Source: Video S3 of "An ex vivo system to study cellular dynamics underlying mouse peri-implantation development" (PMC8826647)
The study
The authors build a 3D culture, in a Matrigel-collagen gel, for mouse embryos around the time of implantation, and use it with imaging, measurement and perturbation to study how embryonic and extra-embryonic tissues develop and interact.

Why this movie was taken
It is part of setting up live imaging of the gel culture. One H2B-GFP;mT embryo, recovered at embryonic day 4.5, had its mural trophectoderm cut away by microsurgery, was embedded in gel under culture medium and mineral oil, and was filmed on an inverted light-sheet microscope. Green is H2B-GFP (nuclei); magenta is mT (membrane-targeted tdTomato, cell membranes). Single panel. Volumes were taken every 20 min (z-step 1 µm in 48 h recordings); the printed clock is hours:minutes, 00:00 to 48:00. The medium was exchanged (IVC1 to IVC2) after 24 h. Scale bar 50 µm. It is not stated whether each frame is one plane or a projection; the caption implies that it need not be the equatorial plane.

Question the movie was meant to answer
How do the size, shape and cellular organisation of the embryo change, if at all, over two days of gel culture under light-sheet imaging?

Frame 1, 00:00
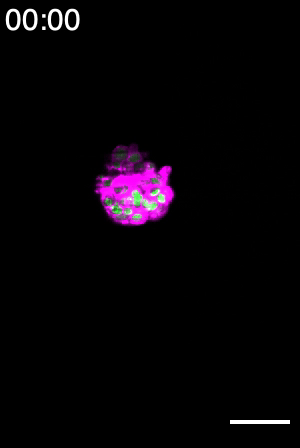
The subject is a mouse embryo at the point of implantation, when it is built from three lineages: pluripotent epiblast, the primitive endoderm covering it, and trophectoderm. In utero, the polar trophectoderm over the epiblast proliferates into extra-embryonic ectoderm, the epiblast polarises into a lumen-forming epithelium, and the endoderm lays down basement membrane around them, together building the egg cylinder. Mural trophectoderm normally invades the uterus; in culture it can attach and spread, probably putting tension on the tissues it adjoins, so it has been cut away. The gel offers a soft three-dimensional surrounding in place of uterine tissue, and the movie asks whether growth and tissue organisation proceed there under repeated imaging.

At the start the embryo is a compact cell mass only about 65 µm across. H2B-GFP marks closely packed nuclei, and mT outlines crowded cells with no evident cavity or ordered epithelium, although saturated membrane signal could hide a small one. A looser, dimmer group of rounded cells projects from one side; these may be trophectoderm left near the cut, but without lineage markers neither they nor the embryo's axis can be assigned. The ragged edge there probably reflects recent surgery, while the opposite surface is smoothly rounded.

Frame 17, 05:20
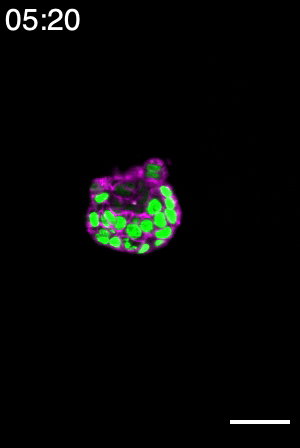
The embryo is resolving into tissue layers, and the dim cells at its ragged end are being drawn into the body. They stood as a mound until about 01:40, flattened by 02:40, and now sit in a concavity flanked by brighter cells. Their position opposite the smooth surface suggests polar trophectoderm. Some live imaging describes this tissue folding inward by apical constriction (PMC6686005), which loss of tension from the removed mural cells may favour; other work finds no folding (PMC10157138). Wound rounding could also retract the mound, and rotation or a different section could contribute. The dark region is not an evident lumen, because it still contains faint nuclei and mT-marked membranes.

Elongated nuclei form a single file along one flank, probably primitive endoderm, around rounder nuclei that are probably epiblast; no epiblast rosette or cavity is clear. The epiblast is already dividing: a large, granular nucleus at 03:40 condenses to a chromatin plate in a rounded cell at 04:00, with smaller nuclei in its place by 04:20. Growth therefore probably contributes to the wider section, about 79 µm, as may a more equatorial plane. Small H2B-GFP fragments near the smooth surface at 05:20 suggest a dying cell, although scattered mitotic chromatin could look similar.

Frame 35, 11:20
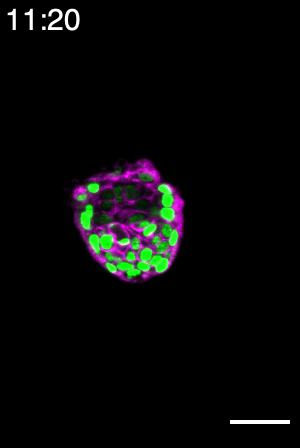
The embryo is growing along an axis into an early egg-cylinder-like form. From the cut face to the smooth tip it lengthens from about 62 to 86 µm, and that tip becomes tapered. The dim cells expand steadily from a small concavity into a many-celled block with clear mT borders. This strengthens the polar trophectoderm reading and suggests that they are forming extra-embryonic ectoderm. Their weak H2B-GFP is probably lineage-related, since flanking cells at the same level stay bright. At 11:00 one rounded, clear cell in the block holds clumped, faint chromatin, probably in mitosis.

Bright cells line both sides of the block in single file, as expected of visceral endoderm, the primitive endoderm's derivative. The presumed epiblast divides repeatedly: two chromatin plates separate beside the block at 05:40, a nucleus condenses irregularly at 06:40, another rounded cell has condensed chromatin at 09:20, and plates separate at the tissue boundary at 10:20. The dark gaps between plates are therefore cytoplasm, and the clear space at 11:20 looks like a membrane-bound, probably mitotic, cell. No lumen is evident. Proliferation probably drives much of the growth, although a shifting section could contribute.

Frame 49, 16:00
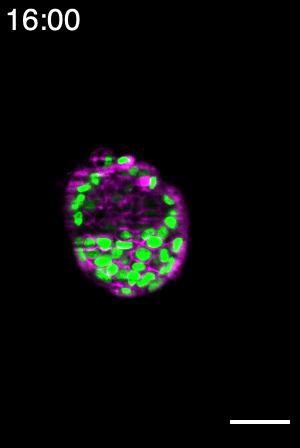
The presumed extra-embryonic ectoderm is now driving most of the lengthening. Its dim block deepens from about 34 to 50 µm, while the epiblast-containing half gains only a few micrometres. mT-marked borders still cross the block, so it is growing as solid tissue. Two short, parallel, faint chromatin bars lie inside it near the boundary at 12:20, probably a late mitosis, which supports proliferation there. In other work, epiblast FGF signalling maintains this lineage (PMC6686005).

The interface with the presumed epiblast straightens into a sharp, nearly flat boundary, with little sign of the two populations mixing. The epiblast keeps dividing: two plates flank a clear gap at 13:20, and dumbbell-shaped chromatin appears deep in the tissue at 14:40 and at the boundary at 15:20. Its cells remain packed, without an evident rosette or lumen.

Bright single-file nuclei now curve around the block's shoulder, and the cut face becomes domed by 15:20. Visceral endoderm may be spreading over the block, though a shifted section could also reveal these cells. A thin-walled bleb there may be a damaged cell. The opposite tip has broadened, so its earlier taper was not lasting.

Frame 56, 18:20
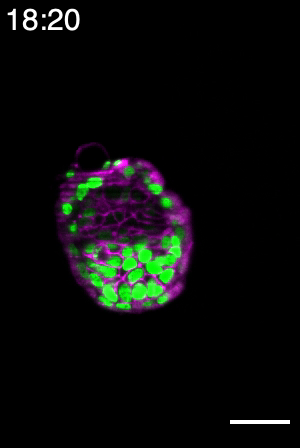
Growth is now shared by both halves. The presumed epiblast deepens from about 53 to 58 µm, while the region from the boundary to the cut face gains a similar amount and the embryo widens from about 101 to 113 µm. Proliferation probably underlies this, although the sampled plane may also shift.

The epiblast may be starting to order as an epithelium: by 18:00 large nuclei line up side by side at the tip, just inside a thin file of flattened, probably visceral endoderm nuclei. In other work, basement membrane from that endoderm cues epiblast polarity. Neither a rosette centre nor a lumen is clear.

Presumed extra-embryonic ectoderm cells show sharper mT borders. Two rounded clear profiles at 17:40 soon lose that shape, so they may be transiently rounded cells rather than a lasting cavity.

At the cut face, the bleb shrinks by 16:40, then inflates to about 26 µm with no visible nucleus. Residual trophectoderm may be pumping fluid into a vesicle, although swelling of a damaged cell remains possible.

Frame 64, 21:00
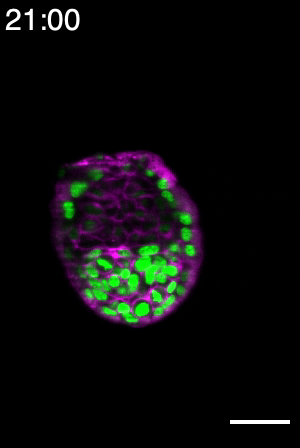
The embryo is growing in both halves, and mitoses are visible in all three presumed tissues. The section lengthens from about 129 to 147 µm, excluding the bleb, and widens from about 113 to 126 µm. Extra-embryonic ectoderm probably contains another dividing cell: a faint chromatin bar lies across a rounded, clear cell near the boundary at 19:40. This supports continued proliferation there and a mitotic origin for some of its transient clear profiles.

A visceral endoderm nucleus becomes two compact plates by 19:40, stacked along the flank. Dividing in the plane of the layer adds cells without thickening it, helping it cover the expanding core. Irregular condensed chromatin marks several epiblast mitoses, including two at 21:00. The earlier row of large tip nuclei becomes less regular, so epithelial ordering remains uncertain; no lumen is evident.

The bleb swells further to about 32 µm at 19:00, with a lumpy, bright nucleus at its edge at 18:40. It is sharply reduced by 19:20, leaving brief H2B-GFP fragments nearby. Swelling followed by collapse favours a damaged cell that burst over a lasting trophectoderm vesicle, although a shifted plane could contribute.

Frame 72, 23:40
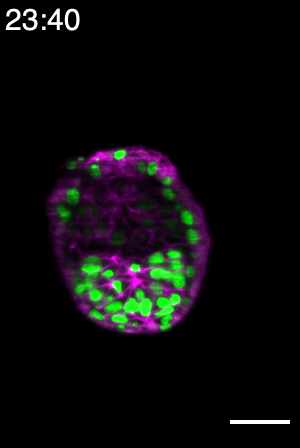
The presumed epiblast is probably forming a rosette, the first clear sign here that it is polarising into an epithelium. By 23:20 its mT-marked borders converge on a bright central focus, with several elongated nuclei pointing toward it, and the focus persists at 23:40. In other work, endoderm-derived basement membrane orients epiblast cells so that their apical ends constrict together, and a lumen later opens there. No lumen is evident yet. The clear profile near the centre at 22:00 does not last and may have been a rounded cell or a shifted section.

The interface with extra-embryonic ectoderm now dips centrally, as if the epiblast were becoming cup-shaped. Divisions continue during this reorganisation: irregular chromatin near the interface at 22:20 is followed by two parallel plates at 22:40, and a chromatin plate stands near the tip at 23:20. Compact nuclei beside the focus could be dividing or dying cells.

Overall growth continues, from about 147 to 156 µm long and 127 to 137 µm wide.

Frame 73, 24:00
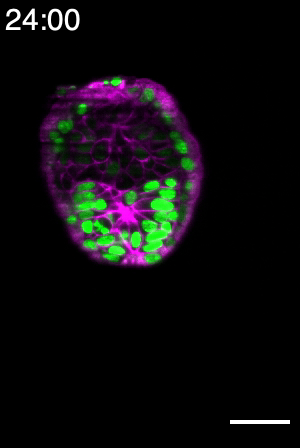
The presumed epiblast now shows an unmistakable rosette, which strengthens the reading that it is polarising. Narrow cells radiate from one star-shaped mT focus, and most of their nuclei lie toward the outer edge, elongated along the spokes. This arrangement suits cells constricting apically at a shared centre while keeping their bases on the endoderm's basement membrane. The focus is about twice as broad as at 23:40, probably because apical membrane is concentrated there, but no lumen is evident, and saturated mT could hide a narrow one.

The whole embryo has been displaced, presumably by the 24 h medium exchange, so much of this sudden clarity may come from a better-placed section rather than 20 minutes of remodelling. Length and width are essentially unchanged, near 158 and 136 µm.

Within the rosette, a rounded, clear cell contains irregular condensed chromatin pieces, probably in mitosis, although death is possible. Extra-embryonic ectoderm remains solid beside the cup-shaped epiblast, but it too shows order: some of its cells elongate toward a weaker mT-marked convergence in the middle of the block. In other work, this tissue forms an inward-facing apical domain at its core (PMC10157138), so it may be polarising as well.

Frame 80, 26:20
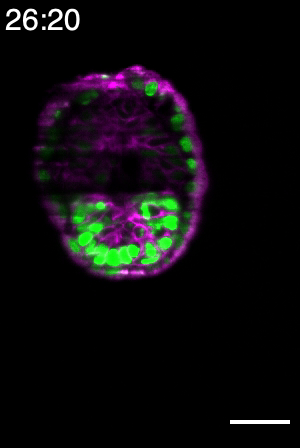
Both inner tissues are now organising around a core. The epiblast is shifting from a compact rosette toward a cup-shaped epithelium with a nucleus-poor centre: its single mT focus loosens by 24:40, lies close to the extra-embryonic boundary by 25:20–25:40, and gives way to a network of membranes by 26:20, while large nuclei line the outer edge and tip. Apical surfaces may be separating before a lumen opens, but crowded divisions or a shifted plane could also break up the focus; no epiblast lumen is evident.

Extra-embryonic cells fan out from an mT-rich convergence in mid-block from 24:20 to 25:40, as expected if their apical ends now face inward. A sharp-edged dark pocket appears between this site and the epiblast at 26:20. It is darker than the surrounding light loss, so it is probably an early cavity.

Several epiblast cells have condensed chromatin inside the peripheral nuclei, including a clear metaphase plate in a rounded cell at 26:00. This suits interkinetic nuclear migration, in which nuclei move apically to divide, though none can be followed here.

The embryo lengthens from about 158 to 178 µm, mostly in the extra-embryonic half. Brief H2B-GFP fragments in a bulge of the tip endoderm at 25:20 suggest a dying cell.

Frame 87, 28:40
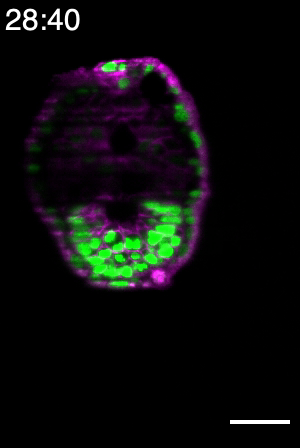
The epiblast is probably opening its lumen, the start of the pro-amniotic cavity. At 26:40 a dark notch appears at the mouth of its cup. It enlarges and persists, reaching about 28 µm across by 28:40, with mT-marked apical membranes lining its floor and nuclei set back from it. That fits hollowing, in which apical membranes separate without needing cell death (PMC3991392). Condensed chromatin in rounded cells near the lumen at 26:40–27:20 agrees with apical mitosis.

Extra-embryonic ectoderm cavitates at the same time, in two places. A round hole opens at 26:40 at the site where its cell borders had converged, and the pocket nearer the epiblast becomes a distinct irregular space by 27:00. The two meet through a narrow neck at 27:40–28:00, then tissue separates them again in the section by 28:20. In utero such spaces later join the epiblast lumen (PMC3991392); here mT between them is very faint at 27:00 but clear from 27:20, so no lasting connection is seen. Another hole lies under the cut face by 28:20, of uncertain origin.

An mT-rich ball with fragmented H2B-GFP at the tip is probably a dying endoderm cell. The embryo grows to about 193 by 155 µm, fluid probably now adding to proliferation.

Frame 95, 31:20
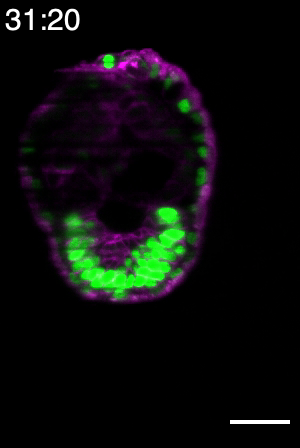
The epiblast is now a clear cup-shaped, pseudostratified epithelium around a widening pro-amniotic cavity. Its lumen broadens from about 28 to 42 µm, while nuclei retreat into a basal band, leaving an mT-lined, nearly nucleus-free apical zone on its floor. Rounded cells with irregular chromatin still border the lumen at 28:40–29:40, but few remain by 31:20; a partly synchronous round of apical divisions followed by basal nuclear return could explain this, as could a shifted section. Small H2B-GFP fragments at the lumen floor at 29:00–29:40 suggest dying cells being shed or cleared.

The extra-embryonic space beside the boundary persists as a dark patch through 29:00, widens to about 30 µm by 29:40 and reaches about 50 µm across by 31:20. It is therefore probably an enlargement of the earlier boundary-side pocket. A thin mT-marked partition still separates it from the epiblast lumen, so fusion is not evident. The round hole farther from the epiblast narrows to a slit, and the space under the cut face shrinks.

The embryo reaches about 212 by 165 µm, and the dying ball in the tip endoderm is gone by 29:40.

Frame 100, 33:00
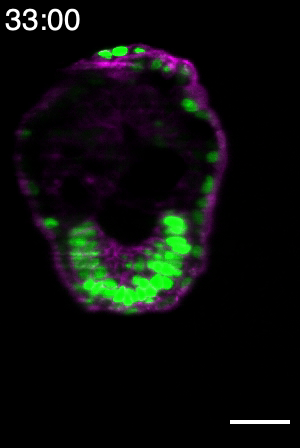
The pro-amniotic cavity keeps expanding, and the epiblast is lengthening into deeper cup walls rather than thinning at its base. Its lumen broadens from about 42 to 55 µm and the nuclear cup deepens from about 66 to 78 µm, while the tip wall stays near 57 µm. Fluid entry together with cell addition could explain this. At 32:20 a rounded cell beside the lumen and another nearer the tip contain irregular chromatin; the latter holds separate masses by 32:40, probably mitosis, although death is possible. Its depth suggests an oblique section or non-apical division.

A visceral endoderm cell shows a chromatin bar across its layer at 32:20, as expected of a metaphase plate dividing within the layer and extending the envelope.

The main extra-embryonic cavity also enlarges, to about 55 by 43 µm, and a smaller one opens to its side from 32:00, about 20 by 24 µm by 33:00, so this tissue is cavitating at several sites. The partition beside the epiblast lumen thins and dims but can still be traced at 33:00, so the cavities probably remain separate in this section. The embryo reaches about 226 by 177 µm.

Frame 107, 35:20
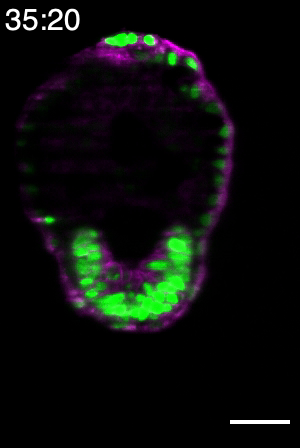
The extra-embryonic half now accounts for nearly all the elongation, while the epiblast cycles its nuclei without enlarging its cup. The embryo grows from about 226 to 248 µm, almost entirely above the tissue boundary; the nuclear cup stays near 77 µm deep and its tip wall near 56 µm. The extra-embryonic cavities are being rearranged. At 33:40 a space reopens where the first round hole had narrowed to a slit, meets the larger cavity by 34:00–34:20, and by 35:20 still touches it at a narrow corner. This looks like spaces joining within one tissue, although a shifting plane could open and close the link. An mT-marked partition still separates them from the epiblast lumen. Fading signal leaves divisions in this tissue unresolved.

In the epiblast, nuclei enter the formerly clear apical zone from 33:20, and a rounded cell at 33:40 has clumped, probably mitotic chromatin. By 35:20 most nuclei lie basally again, with one rounded, weakly labelled cell near the lumen. This second transient occupation strengthens the case for interkinetic migration, which tracking has shown in E6–E6.5 epiblast (PMC3704669), although single nuclei cannot be followed here and the plane may shift.

A visceral endoderm cell at the boundary probably forms a metaphase plate by 35:20: compact chromatin lies across its layer, so division would extend the envelope.

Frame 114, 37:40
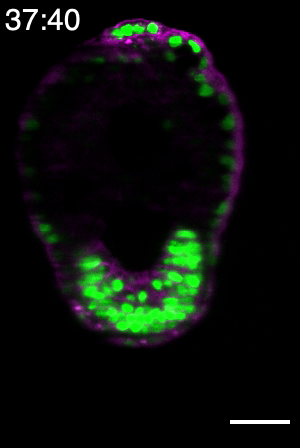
The epiblast is going through another burst of division at the lumen. At 36:00 a metaphase plate sits just under the apical surface, standing roughly perpendicular to the lumen floor, so division would place both daughters within the epithelium. At 36:20 a rounded cell beside the lumen holds two separated chromatin masses, and at 37:20 another has irregular, probably prometaphase chromatin. From 36:40 small, compact nuclei scatter through the formerly clear apical zone and remain at 37:40. Many may be new daughters not yet returned basally, though some could be dying cells. The tip wall appears thicker, from about 55 to 62 µm; crowding or a more oblique section could explain this. One cup arm now ends lower than the other, perhaps because the embryo has tilted.

The extra-embryonic cavity nearer the cut face becomes the dominant one, growing from about 34 to 51 µm across, while the space to its side shrinks. Fluid may be collecting in one central cavity, though a moving plane could contribute. A dim partition still lies between it and the epiblast lumen.

Visceral endoderm keeps pace: at 36:40 two compact chromatin masses near the tissue boundary lie separated along the layer, probably an in-plane division. The embryo reaches about 274 by 190 µm, with both halves contributing again.

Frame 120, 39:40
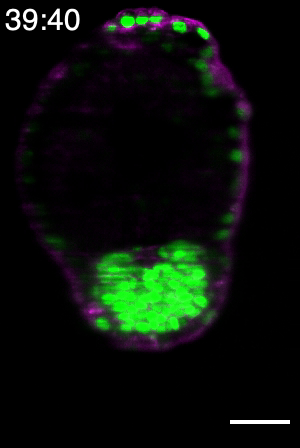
The epiblast has probably kept its pro-amniotic cavity, and the apparent filling of its cup most likely means that this end is leaving the midplane, so that the section crosses its wall. From 37:40 the lumen becomes shallower. The nucleus-poor, mT-rich apical zone then takes its place around 38:20–39:00, and by 39:40 tightly packed, rounded nuclei fill the cup. That sequence, lumen then apical zone then basal nuclei seen end-on, is what a slice moving outward through a pseudostratified wall would cross. The central extra-embryonic cavity meanwhile stays in view and appears to widen from about 51 to 57 µm, so the embryo has probably tilted rather than drifted sideways as a whole. Collapse or infilling by division cannot be excluded, but the embryo does not deflate: it grows from about 273 to 286 µm long and 190 to 195 µm wide.

Division probably continues, since two compact chromatin masses lie side by side below the lumen at 38:00. Small dense bodies in the apical zone until 39:20 could be mitotic or dying cells.

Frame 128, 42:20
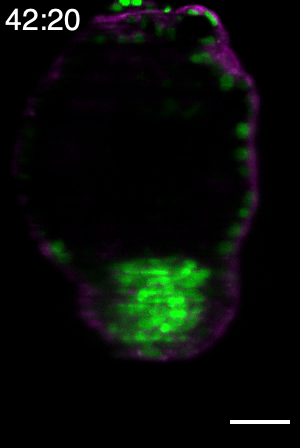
The extra-embryonic half keeps inflating as the epiblast end changes little in outer width, so a waist sharpens at their boundary, especially on one flank. The embryo widens from about 194 to 204 µm and reaches at least 295 µm long, probably through cavity filling and cell addition. One large central cavity, about 65 µm across at 41:00, can be traced in this half until about 41:40, after which its walls are too dim to follow. Visceral endoderm still encloses it: more regularly spaced nuclei line the better-lit flank, through division or a shifted plane.

The epiblast still shows no lumen. Its last mT-rich, nucleus-free remnant beside the boundary persists until 41:20 and is gone by 42:00, while the nuclear mass narrows from about 94 to 85 µm and blurs. The surrounding endoderm zone looks broader, as in an oblique cut through the wall. Because the outer profile does not shrink and the neighbouring cavity stays in section at first, tilting of the epiblast end fits better than simple outward drift, though genuine infilling remains possible.

At the cut face, bright cells bulge outward above an mT-marked sheet; small H2B-GFP fragments from 41:20 suggest some are dying. Beside them, a space under the shoulder swells to roughly 35 µm.

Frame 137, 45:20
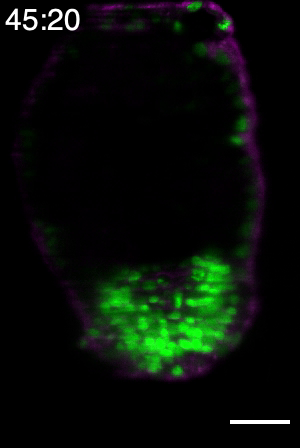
The epiblast reappears as a cup-shaped epithelium that is still dividing, which makes collapse or permanent infilling unlikely and strengthens the oblique-section reading of the last two notes. Between 42:40 and 43:20 its nuclear mass abruptly widens and sharpens, too fast for growth, so the plane has probably moved back toward the middle. An mT-marked, nucleus-poor zone shows near the boundary at 43:20, is crowded by compact chromatin from 43:40 to 44:40, and by 45:20 again lies between two nuclear arms. An open lumen is still not clear.

At 45:20 a chromatin bar in this zone, parallel to the embryo's long axis, is probably a metaphase plate, as expected of apical division.

From 43:40 bright nuclei reach from the epiblast into the endoderm zone at the tip. An obliquely cut bulge or endoderm nuclei could explain this; cells crossing the boundary would need tracking.

The tip advances about 17 µm as the cut face leaves view, so elongation probably continues, though displacement contributes. Maximum width barely changes, near 210 µm, while the waist softens.

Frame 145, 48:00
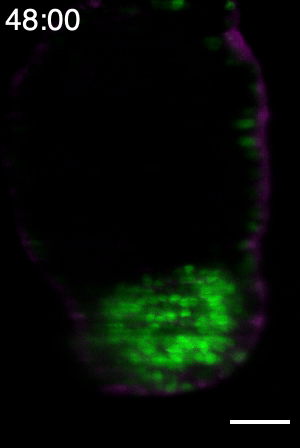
The epiblast is still a dividing cup at 48:00, and the whole embryo keeps lengthening. At 45:40 several compact chromatin plates stand in the mT-marked apical zone. Two face each other about 14 µm apart across a clear gap, the pattern of anaphase with the spindle along the lumen floor; a second parallel pair, about 11 µm apart, may be the sisters of the 45:20 metaphase plate. Such divisions keep both daughters in the epithelium. By 46:20 most plates are gone, leaving a shallow nucleus-poor notch between the nuclear arms, as expected after apical division. Small nuclei crowd it again by 48:00, but blurring and fading signal leave mitosis and lumen unresolved.

At the tip, three rounded nuclei at 46:20 form a row separated from the epiblast by a dark gap. This favours visceral endoderm over epiblast cells crossing the boundary.

Flank endoderm nuclei hold position while tip and cut-face cells move outward, roughly 12 and 16 µm, so elongation is genuine, probably through proliferation and cavity filling. Width reaches about 218 µm. From a compact 65 µm mass, the embryo has become an egg-cylinder-like structure over 325 µm long, although its extra-embryonic interior is by now too dim to interpret.

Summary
A peri-implantation embryo becomes an egg cylinder when epiblast polarises and opens a lumen, polar trophectoderm builds extra-embryonic ectoderm, and visceral endoderm expands as their envelope. Lineages here are inferred from position and shape.

The compact mass at 00:00 resolved into these presumed tissues by 11:20. Epiblast was dividing from 04:00. A dim block of probable extra-embryonic ectoderm, with likely mitoses at 11:00 and 12:20, then drove much of the lengthening, and an endoderm division within the layer showed by 19:40. Epiblast borders converged on a focus at 23:20, and a clear rosette showed at 24:00, while extra-embryonic cells fanned around a weaker centre. The epiblast lumen and extra-embryonic cavities opened almost together, at 26:20–26:40. The epiblast became a cup-shaped, pseudostratified epithelium, where rounded cells divided near the apical surface. Extra-embryonic spaces appeared to rearrange toward one large central cavity, still separated from the epiblast lumen by a thin partition while both could be seen.

From about 38:00 the epiblast lumen left the section, probably because the embryo tilted. The cup partly reappeared by 45:20, and elongation continued to 48:00.

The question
The movie answers this clearly for overall size and shape, and partly for cellular organisation. The embryo grew from about 65 µm across at 00:00 to more than 325 by 218 µm at 48:00, when its cut end lay outside the field. It changed from a round mass to an elongated, two-part egg-cylinder-like form. Layering is clear at 18:20, the rosette at 24:00, the opening lumen at 28:40 and the deep epiblast cup at 37:40.

Late organisation is less certain: light loss hides the extra-embryonic interior after about 41:40, and the section shifts. One embryo without an unimaged or in utero control cannot show whether imaging altered its development.

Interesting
1. Extra-embryonic cells fanned around an mT-rich centre from about 24:00, and a round hole opened at that site at 26:40. Other spaces opened nearby, met at 27:40 and 34:00, and one central cavity dominated by 37:40. This suits an inward-facing apical domain, reported as polarity inversion (PMC10157138), with later joining of spaces. Moderately sure of the holes, less of their joining, because the plane moves. Apical markers, a fluid tracer and full volumes would test it.

2. Compact or rounded nuclei repeatedly crowded the epiblast's apical zone, around 33:20, 36:40 and 44:00, then partly cleared after the first and last. This could mean interkinetic migration, known in E6–E6.5 epiblast (PMC3704669), with partly synchronous division. Low to moderate confidence, because plane shifts could mimic it. Tracking nuclei in full volumes with a cell-cycle reporter would decide.

3. Presumed extra-embryonic ectoderm had weaker H2B-GFP than the flanking endoderm at the same level by 11:20. Reporter expression or dilution by division may differ between lineages. Moderately sure of the early difference; later dimming also affects mT, so light loss contributes. Lineage staining with total-histone normalisation, in cleared or dissociated embryos, would test this.

